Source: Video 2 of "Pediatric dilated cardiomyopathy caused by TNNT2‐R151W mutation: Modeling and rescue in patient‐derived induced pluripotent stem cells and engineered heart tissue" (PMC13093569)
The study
The authors made induced pluripotent stem cells from two unrelated children with dilated cardiomyopathy (DCM1, DCM2), both heterozygous for TNNT2-R151W (cardiac troponin T). From each they also made lines carrying added wild-type TNNT2 (wtTNNT2-OE). They compare cardiomyocytes and engineered heart tissues (EHTs) from these lines.

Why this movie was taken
It is one of four videos of EHTs (R151W and wtTNNT2-OE, DCM1 and DCM2). The caption does not say which tissue this is, so patient and genotype are unsure. Cardiomyocytes were cast in fibrin and Matrigel between two flexible PDMS pillars (1.2 mm diameter, 6.5 mm apart) and recorded on about day 14 under 1 Hz stimulation. Single greyscale panel, no fluorescent marker described. Pillar displacement in such videos was tracked to calculate force. Stated resolution 3.79 µm per pixel; no scale bar or clock in the two frames seen; frame rate not stated.

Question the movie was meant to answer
Does the tissue move under pacing, and if so how far, in which direction and how regularly?

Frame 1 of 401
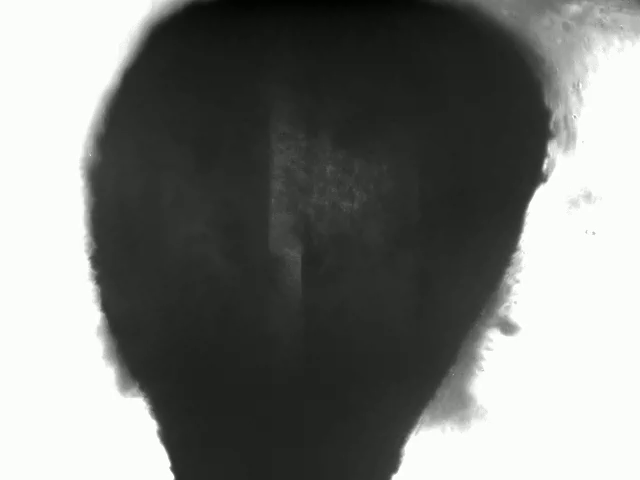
This engineered heart tissue is a strip of stem cell-derived cardiomyocytes in fibrin and Matrigel, strung between two flexible pillars, and here we see one end of it. The dense tissue blocks transmitted light and forms a bulb, probably wrapped around one pillar, tapering to a neck that presumably runs toward the other. Tapering like this fits a gel that its cells have compacted over two weeks of steady pulling. The paler fringes along its flanks are probably thin, cell-poor matrix left outside the compacted body.

In working cardiomyocytes, each pacing pulse triggers an action potential and a calcium rise. Calcium binds troponin C, and troponin T, which anchors the troponin complex to tropomyosin, helps pass that signal on so myosin can pull on actin. If enough cells shorten together, the pillars bend inward, then spring back as calcium is cleared. In other systems, dilated cardiomyopathy variants of troponin T often weaken this calcium response, and added wild-type protein might restore it by competing for places in the filament. This tissue could carry either genotype.

One frame cannot tell rest from contraction. With 1 Hz pacing, a responding tissue should shift along its long axis, toward the unseen pillar, once per second.

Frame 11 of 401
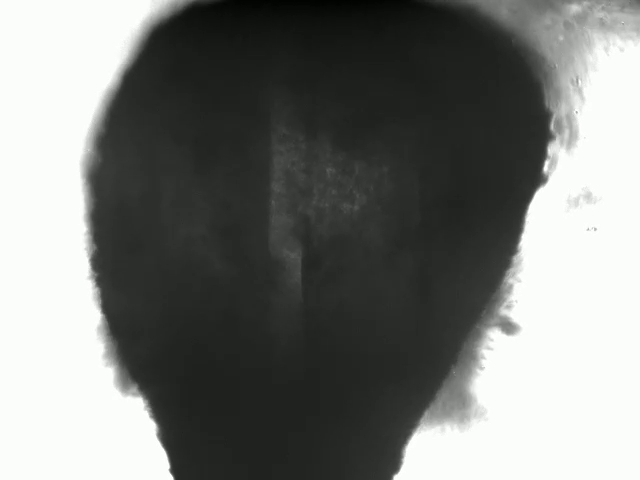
The tissue rests for nearly all of this interval and probably begins to contract at its very end. Through frame 10 the bulb, shoulders and neck hold their places, apart from a faint outward creep of about 0.4% of the bulb's width. In frame 11 the shoulders and inner texture step the other way, toward the unseen pillar, by just under 1% of that width. The step is small, but it is several times larger than the changes before it and is shared across the body.

The simplest reading is that the cardiomyocytes are between beats until frame 10: calcium is low, tropomyosin keeps myosin off actin, and the tissue's resting tension balances the bent pillar. The creep could be the last of an earlier relaxation. The step in frame 11 would then be the first shortening after a fresh calcium rise.

Because the frame rate is unknown, ten frames of stillness say nothing yet about weakness or failed capture. If this is the start of a beat, the same movement should grow over the next frames and then reverse.

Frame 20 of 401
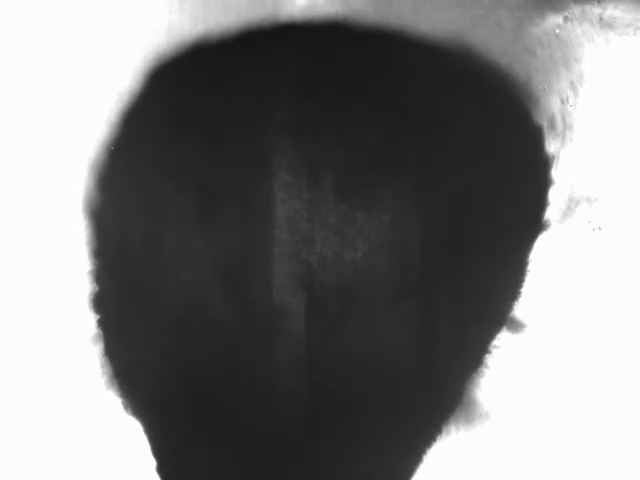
The tissue is now contracting, pulling this end toward the unseen pillar. The outer margin of the bulb is drawn into view, and the shoulder bump and inner texture travel the same way by about a tenth of the bulb's width. The movement is fastest early in the interval and slows as frame 20 approaches, but has not reversed, so this is the shortening phase of a beat nearing its peak. Because the bulb moves largely as a unit with little change in width, most of the movement is probably the strip pulling along its length and bending the pillar beneath this end. Underneath, calcium has presumably risen across many coupled cells, letting myosin engage actin together.

The flank fringe and its nub hardly move while the dense body sweeps past, which argues against a drifting stage. The fringe is therefore probably only loosely tied to the contracting body.

The preceding stillness now reads as rest between beats, and the small step in frame 11 as this beat's onset. One beat cannot establish pacing capture, regularity or genotype.

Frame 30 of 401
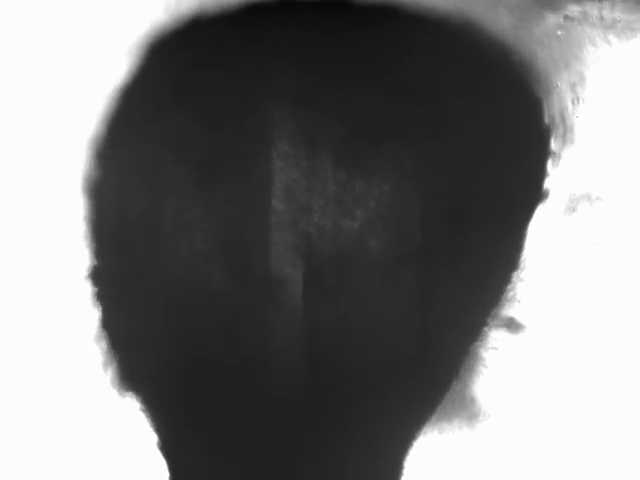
The tissue passes its peak near frame 22 and begins to relax, letting the bent pillar draw this end back outward. The bulb stays close to maximum shortening until about frame 23, then reverses, and the return is fastest around frames 27–29. By frame 30 the shoulder bump and inner texture have gone back by roughly 7% of the bulb's width, and the outer margin has reached the edge of view. The earlier inward shift was about a tenth of that width, so the return is still incomplete.

In pillar-mounted heart tissues, force is calculated in proportion to pillar displacement (PMC9009597), so the flat top probably marks the moment when cross-bridge force stops rising and starts to fall. Cardiomyocytes are presumably pumping calcium into the sarcoplasmic reticulum and exporting it; as calcium leaves troponin C, tropomyosin covers actin and cross-bridges detach.

The flank nub stays nearly fixed while the withdrawing body uncovers more fringe beside it, again arguing against stage drift. This reversal confirms a beat rather than one-way compaction, but regularity needs a second one.

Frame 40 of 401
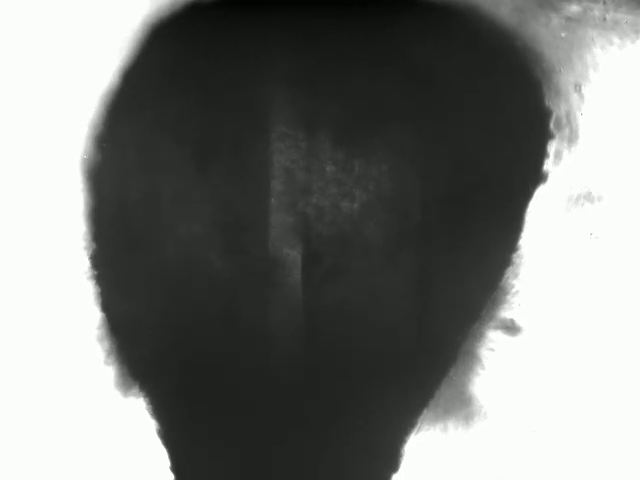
The tissue finishes most of its relaxation, and the movement slows as this end nears its resting position. The bulb slides outward quickly until about frame 35, then only creeps. The shoulder bump and inner texture travel about another 4% of the bulb's width, which with the earlier 7% roughly cancels the inward shift, so this beat leaves little or no lasting shortening. A thinner part of the neck also comes into view as the body withdraws, and the flank nub still holds its place.

If pillar displacement reports tissue force, as is assumed when such videos are analysed (PMC9009597), the fast return with a slow tail mostly traces the decay of contraction: many cross-bridges detach early, and the last ones let go as remaining calcium is cleared. Viscous resistance from the fibrin-Matrigel matrix probably adds to the tail. Movement alone cannot separate these, so the tail says nothing about genotype.

The tissue has now shown one nearly complete beat, with no second contraction yet to test regularity.

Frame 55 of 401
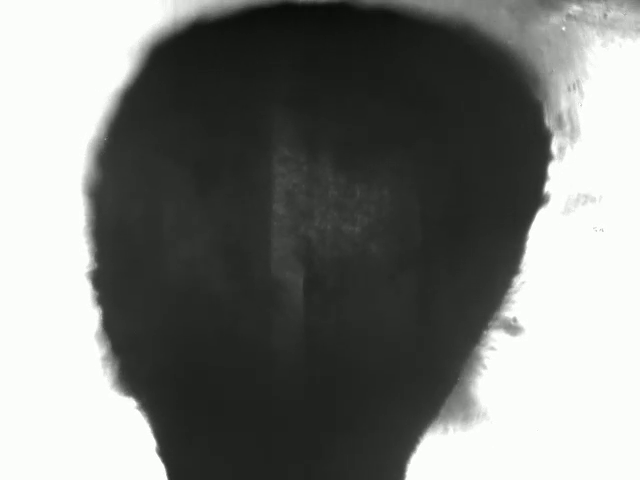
The tissue rests, then starts a second contraction, the first evidence here that its beating repeats. From frame 40 to about frame 51 the bulb creeps outward by less than half a percent of its width, so relaxation was essentially complete by frame 40. Cardiomyocytes are presumably at low calcium then, leaving passive tension to balance the pillar. The bulb then moves inward from frame 52 and has picked up speed by frame 55. The shoulder bump and inner texture have moved by about 5% of the bulb's width, about half of the first beat's excursion, and the outer margin is back in view. The path is the same long axis, and the flank nub again stays nearly put.

The accelerating start probably reflects a fresh calcium rise recruiting cross-bridges across coupled cells. The two onsets, near frames 11 and 52, lie about 40 frames apart. If every 1 Hz pulse captured the tissue, that would imply about 40 frames per second, but spontaneous beating could look the same. One interval cannot establish regularity, and this beat's peak is still to come.

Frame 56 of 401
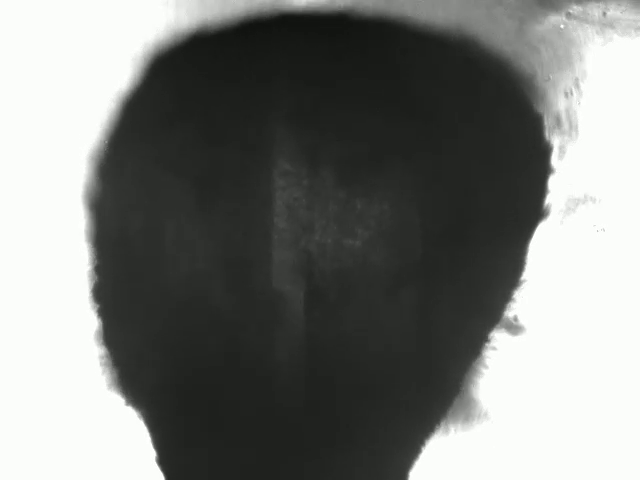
The tissue is in the fast shortening phase of its second beat. The shoulder bump and inner texture travel about 3% of the bulb's width toward the unseen pillar between these two frames. Added to the roughly 5% already covered, that is about three quarters of the first beat's excursion. The bulb keeps its width and slides over more of the nearly stationary flank fringe, so this is again axial pull rather than local squeezing or stage drift.

This step is much larger than the 1.6–1.8% of each of the two steps before it. Frame spacing is uneven, with near-identical pairs such as 50 and 51, so a skipped moment is a likelier cause than a sudden gain in speed. What is firm is that the end is still moving inward, so tissue force is still rising and bending the pillar further. Underneath, calcium is probably high across coupled cardiomyocytes; as troponin lets tropomyosin move off actin, attached myosin heads help more heads bind, steepening the rise.

One frame cannot show whether this beat will match the first, and the speed of shortening cannot identify genotype without a known frame rate and a comparison tissue.

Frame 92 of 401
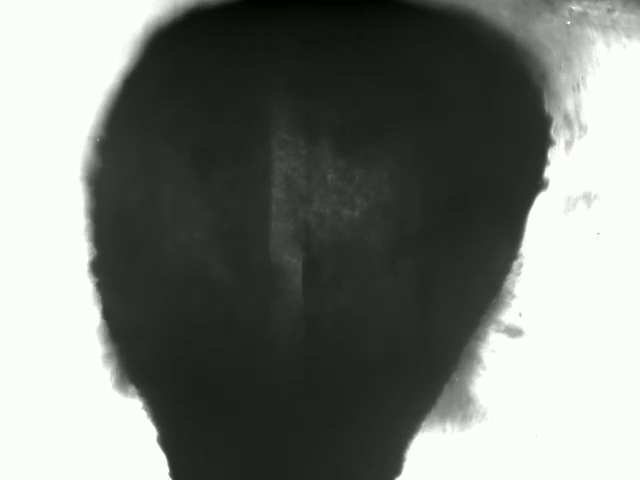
The tissue completes its second beat, rests, and starts a third, so its contractions now look repeated and similar in size. Shortening slows to a peak near frame 62, where the shoulder bump and inner texture sit about 11% of the bulb's width inward of rest, close to the first beat. That is about 0.2 mm if the stated pixel size applies here. The bulb then recoils fast until about frame 74 and barely moves through frame 90, returning to rest as calcium is presumably cleared and the pillar straightens.

By frame 92 the bulb has moved inward again by about 2% of its width along the same axis, past the nearly still flank nub. Matching that early position between the second and third beats gives a spacing of roughly 39 frames, and the first two peaks, near frames 22 and 62, are 40 apart. Two similar intervals favour regular beating, probably one response per pulse, which would mean about 40 frames per second at 1 Hz; steady spontaneous beating remains possible. The full relaxation between beats argues against accumulating tension, but does not identify genotype.

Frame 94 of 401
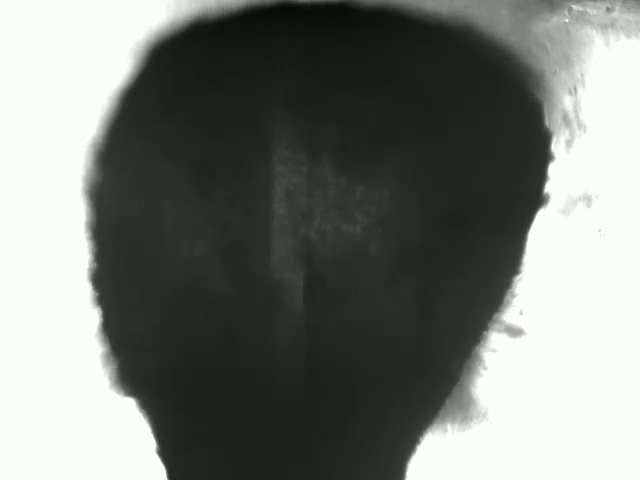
The tissue enters the fast shortening phase of its third beat, pulling this end along the long axis toward the unseen pillar. The shoulder bump and inner texture travel about 3% of the bulb's width, bringing the outer margin into view and the total to about 5–6%, roughly half the previous peak. The bulb keeps its width and covers more of the stationary flank fringe, so coupled cardiomyocytes are probably still shortening together along the strip as calcium rises.

All of this movement comes between frames 93 and 94. Frame 93 repeats 92, so the apparent hesitation is a duplicated video frame rather than a pause in contraction, and the large step after it probably holds two frames' worth of shortening. The step resembles the one at frame 56, but neither gives a true speed. Repeated frames also leave the roughly 40-frame spacing and the inferred frame rate uncertain by about a frame at each onset, so very fine irregularity cannot be judged from these onsets. This beat's peak is still to come.

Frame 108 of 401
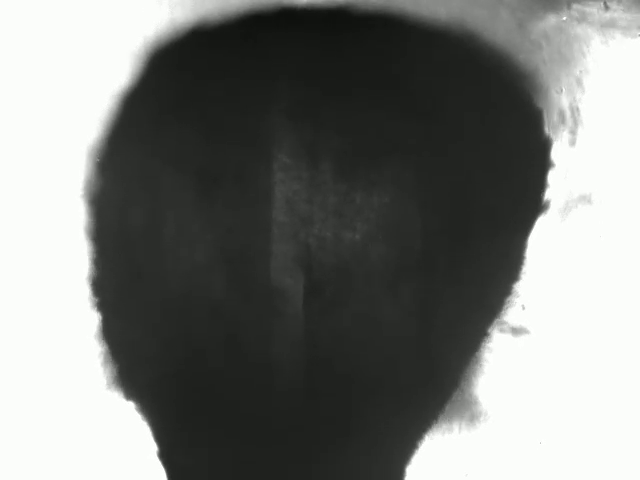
The tissue completes the shortening phase of its third beat and is partway into relaxation. The bulb moves inward quickly until about frame 97, then slows and levels off around frames 101–103, probably where cross-bridge force has reached its maximum and is about to fall. The shoulder bump and inner texture gain another 5–6% of the bulb's width, for a peak of about 11%, close to the earlier beats. The outward return then accelerates, and by frame 108 roughly 40% of the excursion is recovered, probably as calcium is cleared and cross-bridges detach faster than new ones form. The body again covers and uncovers the flank fringe while the nub moves only slightly.

This peak, near frame 102, comes about 40 frames after the second, as the second did after the first. Three similar beats strengthen the case for regular, stable contraction, with no clear sign of weakening, but they cannot distinguish capture of every pulse from steady spontaneous beating, or one genotype from the other.

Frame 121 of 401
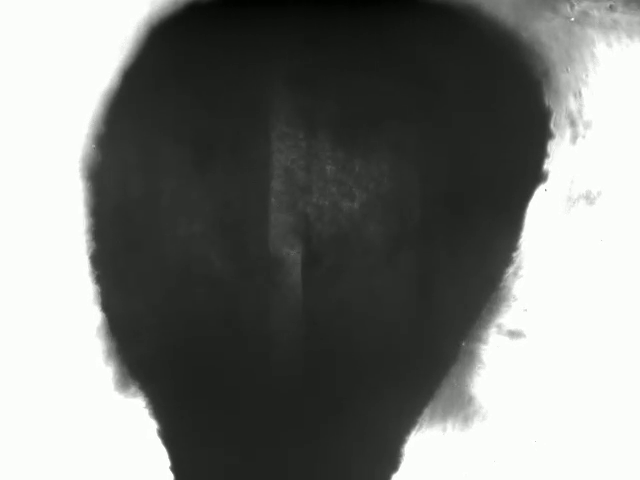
The tissue completes the relaxation of its third beat and settles back close to its resting length. The bulb recoils fast until about frame 115, then only creeps outward through frame 121. The shoulder bump and inner texture return by another 6–7% of the bulb's width, which with the roughly 40% already recovered about cancels the 10–11% peak. So this beat too leaves little or no lasting shortening. Calcium has presumably fallen enough for most cross-bridges to detach, leaving the straightening pillar to restretch the strip.

The fast return lasts roughly 13 frames from peak, against about 12 in the second beat, so relaxation as well as shortening looks reproducible. That would be about a third of a second if every 1 Hz pulse were captured, though this remains an inference. The body uncovers the flank fringe again while the nub stays almost still. No fourth contraction has begun; at the earlier spacing its onset would be expected around frame 130, a further test of regularity.

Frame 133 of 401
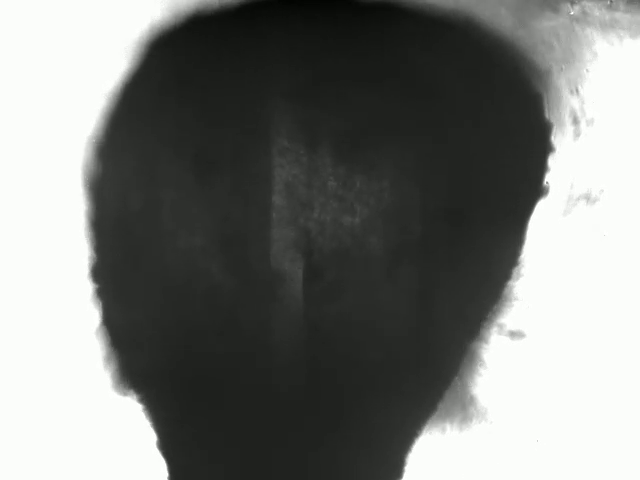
The tissue finishes settling, rests, then starts its fourth contraction on schedule. Through frame 131 the bulb at most creeps outward by under half a percent of its width, so relaxation was essentially complete by frame 121. Between frames 131 and 133 the shoulder bump and inner texture jump 3–4% of that width toward the unseen pillar, the outer margin returns to view, and the body again covers the flank fringe. The nub, thinner than at the start of the movie, barely shifts.

This early position comes about 40 frames after its counterpart in the third beat, the same spacing as the peaks. The abrupt start after a quiet rest suggests that a fresh calcium rise is recruiting coupled cardiomyocytes nearly together, though frame 131 repeats 130 and makes the onset look sharper than it was. The rest probably also gives the sarcoplasmic reticulum time to reload and the pillar to restretch the strip, which would help keep beats alike. A third similar interval strengthens regularity, but steady spontaneous beating remains possible and genotype is still unresolved.

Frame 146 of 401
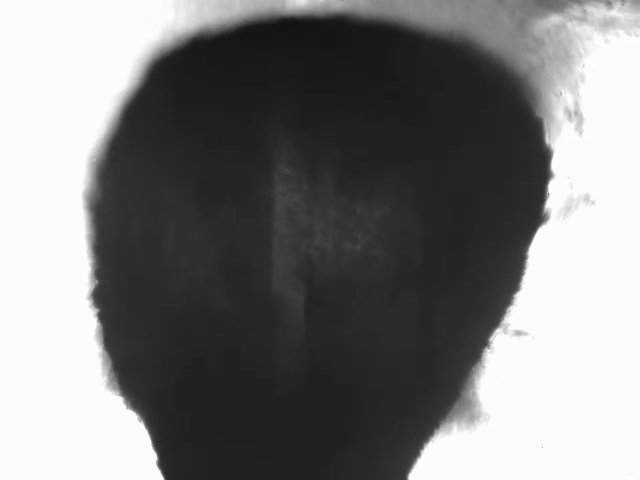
The tissue completes the shortening phase of its fourth beat, holds briefly near its peak, and begins to relax. The shoulder bump and inner texture move inward quickly until about frame 139, then barely move until about frame 144. They gain about 7–8% of the bulb's width, for a peak of about 11%, matching the earlier beats. By frame 146 they have gone back by 1–2%. The nub beside the sliding body has thinned to a streak, so it is probably being worn or pulled away from the fringe, or turning out of focus.

During the plateau, cross-bridge binding and detachment probably come close to balance. As calcium is cleared, detachment should outpace new binding, force falls, and the pillar begins to straighten.

This peak, near frame 142, comes about 40 frames after the third, continuing the same spacing through four beats and implying roughly 40 frames per second if each 1 Hz pulse is captured. Four similar peaks show steady amplitude, but pacing capture and genotype remain unproven.

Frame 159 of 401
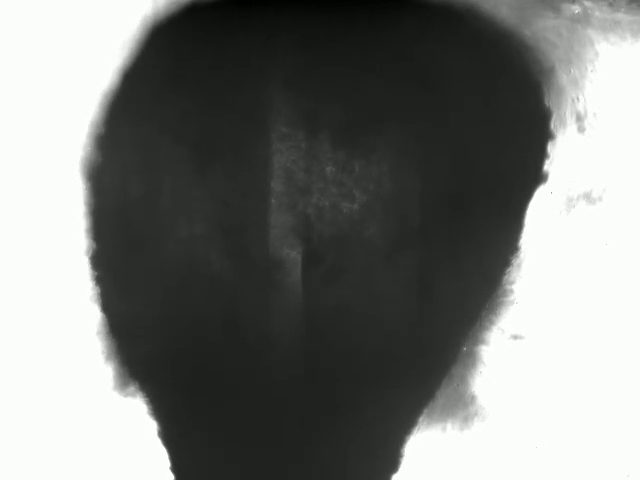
The tissue relaxes from its fourth beat and is back close to its resting length, so none of the four beats has left visible lasting shortening. The bulb recoils outward fastest until about frame 150, slows by frame 153, then only creeps through frame 159. The shoulder bump and inner texture return by about 9% of the bulb's width, which with the 1–2% already recovered roughly cancels the 11% peak.

The fast phase ends some 10 frames after the peak near frame 142, similar to earlier beats given how flat the peaks are, so relaxation shows no sign of slowing from beat to beat. That is consistent with cardiomyocytes clearing calcium about equally well each cycle, although matrix drag may also shape this curve.

The body uncovers the flank fringe, whose broad lower part keeps its place and is the better evidence against stage drift. Its nub is now only a small faint streak, apparently separated from the fringe, so this loosely held material is probably being shed or turning out of focus as the body slides past. No fifth beat has begun; at about 40 frames per beat, its onset should come near frame 171–173.

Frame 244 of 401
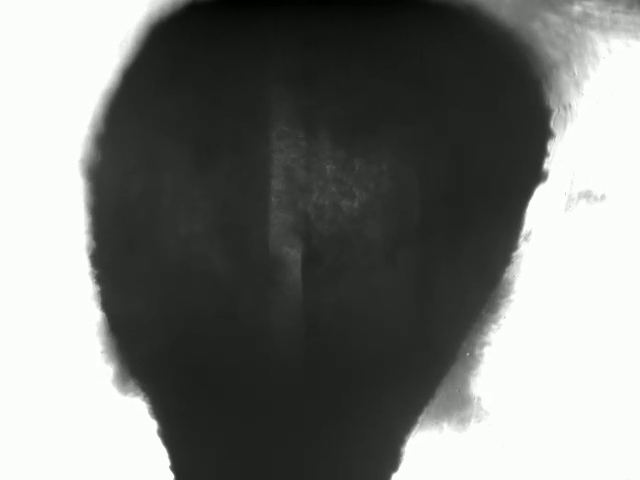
The tissue is still beating at the same size and rhythm through two more full beats, and its resting length has not visibly changed. At rest in frame 244, the shoulder bump and inner texture sit where they did at frame 159, so this activity has left no detectable lasting shortening or stretch.

The fifth beat begins near frame 171, peaks near 182 at about 11% of the bulb's width and is largely relaxed by 195. The sixth starts near frame 211, has shortened by about 7% at 215 and peaks near 222 at about 11%. Recoil is roughly half done by 229 and almost complete by 234. Both onsets and both peaks fall where a 40-frame period predicts, with no skipped beat.

Cardiomyocytes are probably at a steady state, clearing and reloading about as much calcium each cycle as they release, so cross-bridge recruitment stays constant. Such stable timing fits captured pacing, although regular spontaneous beating could look alike, and genotype remains unresolved.

The flank nub fades over these beats, leaving flecks beside the fringe near frame 206 and no trace by 241. Sliding of the body probably helped loosen it, though it may also have turned or left focus.

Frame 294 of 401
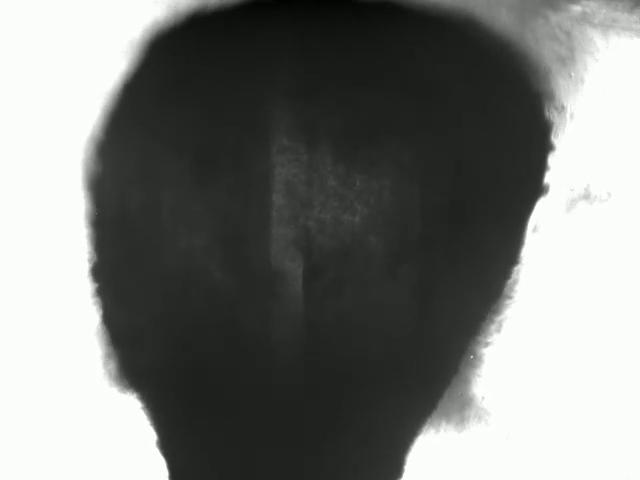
The tissue completes another full beat and starts the next on schedule, so its rhythm and contraction size are holding. It rests until frame 250, begins shortening at 251 and is already about 2% of the bulb's width inward at 252. It is shortened by about 11% at 261, has recovered roughly half of that by 269, is nearly back by 277 and is at rest at 286. By frame 294 the shoulder bump and inner texture have moved inward again by about 3%. The body once more covers and uncovers the flank fringe, whose lower part keeps its place.

This early position matches frame 133, 161 frames earlier, or four cycles of about 40 frames. The half-recoiled state at 269 likewise falls 40 frames after the one at 229. Such a steady phase suggests that an external pacemaker, probably the 1 Hz pulse, triggers calcium release, though very regular spontaneous beating remains possible.

Matching relaxation and full return to rest suggest that calcium is still cleared fully after each activation. Without a comparison tissue, this does not identify genotype.

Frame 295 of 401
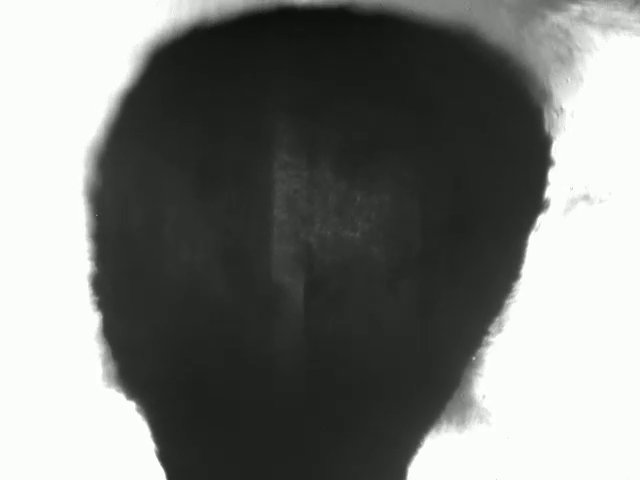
The tissue is in the fast shortening phase of the beat that had just begun, and its coupled cardiomyocytes are pulling this end further toward the unseen pillar. Between these frames the shoulder bump and inner texture move together by about 3% of the bulb's width, and the outer margin comes into view. The total is now about 6–7%, over half of the usual peak of about 11%. Calcium is probably still rising, with cross-bridges binding faster than they detach, so force is growing and bending the pillar further.

This position is close to that at frame 215, two 40-frame cycles earlier, and the step resembles those at frames 56 and 94. The rising phase is therefore repeating, but all three steps probably hold more than one frame's worth of movement, so they give no reliable speed.

The bulb keeps its width while covering more of the flank fringe, which barely moves, consistent with weak coupling to the contracting body. The peak is still to come, and genotype remains unresolved.

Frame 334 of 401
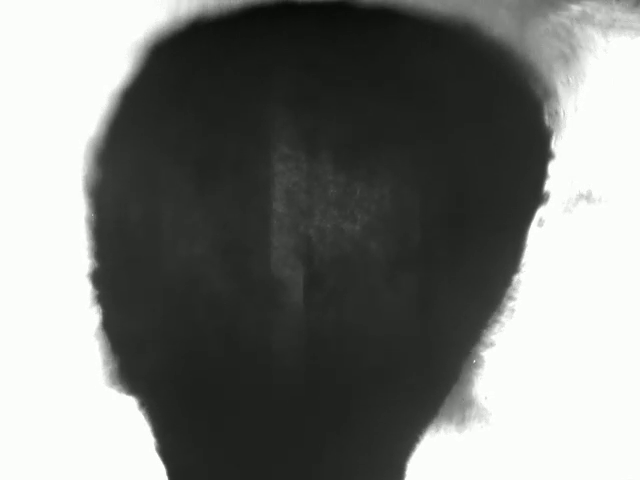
The tissue completes another full beat and is already shortening again, so activation, relaxation and rest are still cycling at the same pace. The shoulder bump and inner texture reach about 11% of the bulb's width inward of rest near frame 301, have recovered roughly half by 308 and nearly all by 315, then stay almost still from 321 to 327. By frame 334 a new contraction has carried them inward about 5%. That lies between the positions at frames 294 and 295, implying a 39–40 frame period. Cardiomyocytes are therefore probably still clearing calcium fully and being retriggered on time, most simply by the pacing pulse, with no sign of fatigue.

A small speck in the flank fringe trails the body, lying furthest inward near frame 308 and settling back more slowly. The fringe is therefore not motionless: its matrix is probably soft and dragged slightly by the contracting body or surrounding fluid. Such viscous lag may contribute to the slow tail of relaxation. Genotype remains unresolved.

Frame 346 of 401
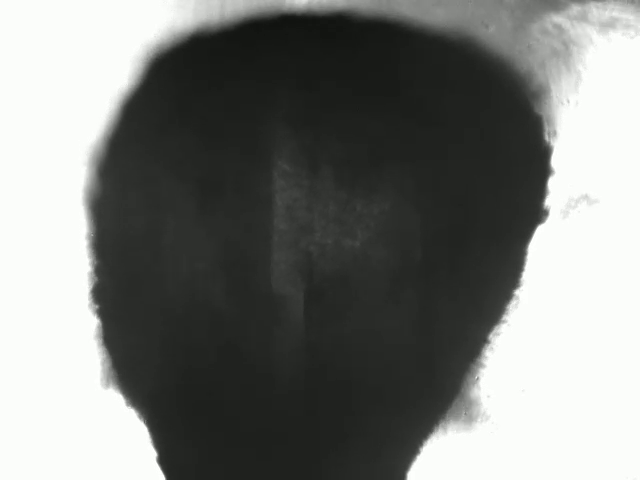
The tissue completes its shortening, holds near peak and begins relaxing. The shoulder bump and inner texture move inward fast until about frame 338, then stay almost level from 340 to 344 at roughly 11% of the bulb's width from rest, matching earlier beats. By frame 346 about 2–3% has been recovered, so cross-bridge force is probably falling as calcium is cleared.

This peak, near frame 342, comes about 40 frames after the last and 200 after the fourth, so five cycles have kept nearly the same phase. Relaxation looks slightly further along than at frame 146, but by less than one frame's movement, which uneven frame timing can explain; the onsets near frames 131 and 331 give 40 frames per cycle. Pacing remains the simplest explanation.

The fringe speck drifts inward steadily by about 3–4% of the bulb's width and keeps going while the dense body reverses. Material locked to the body would reverse with it, so this lag strengthens the case for soft matrix dragged viscously by the tissue or fluid. Genotype remains unresolved.

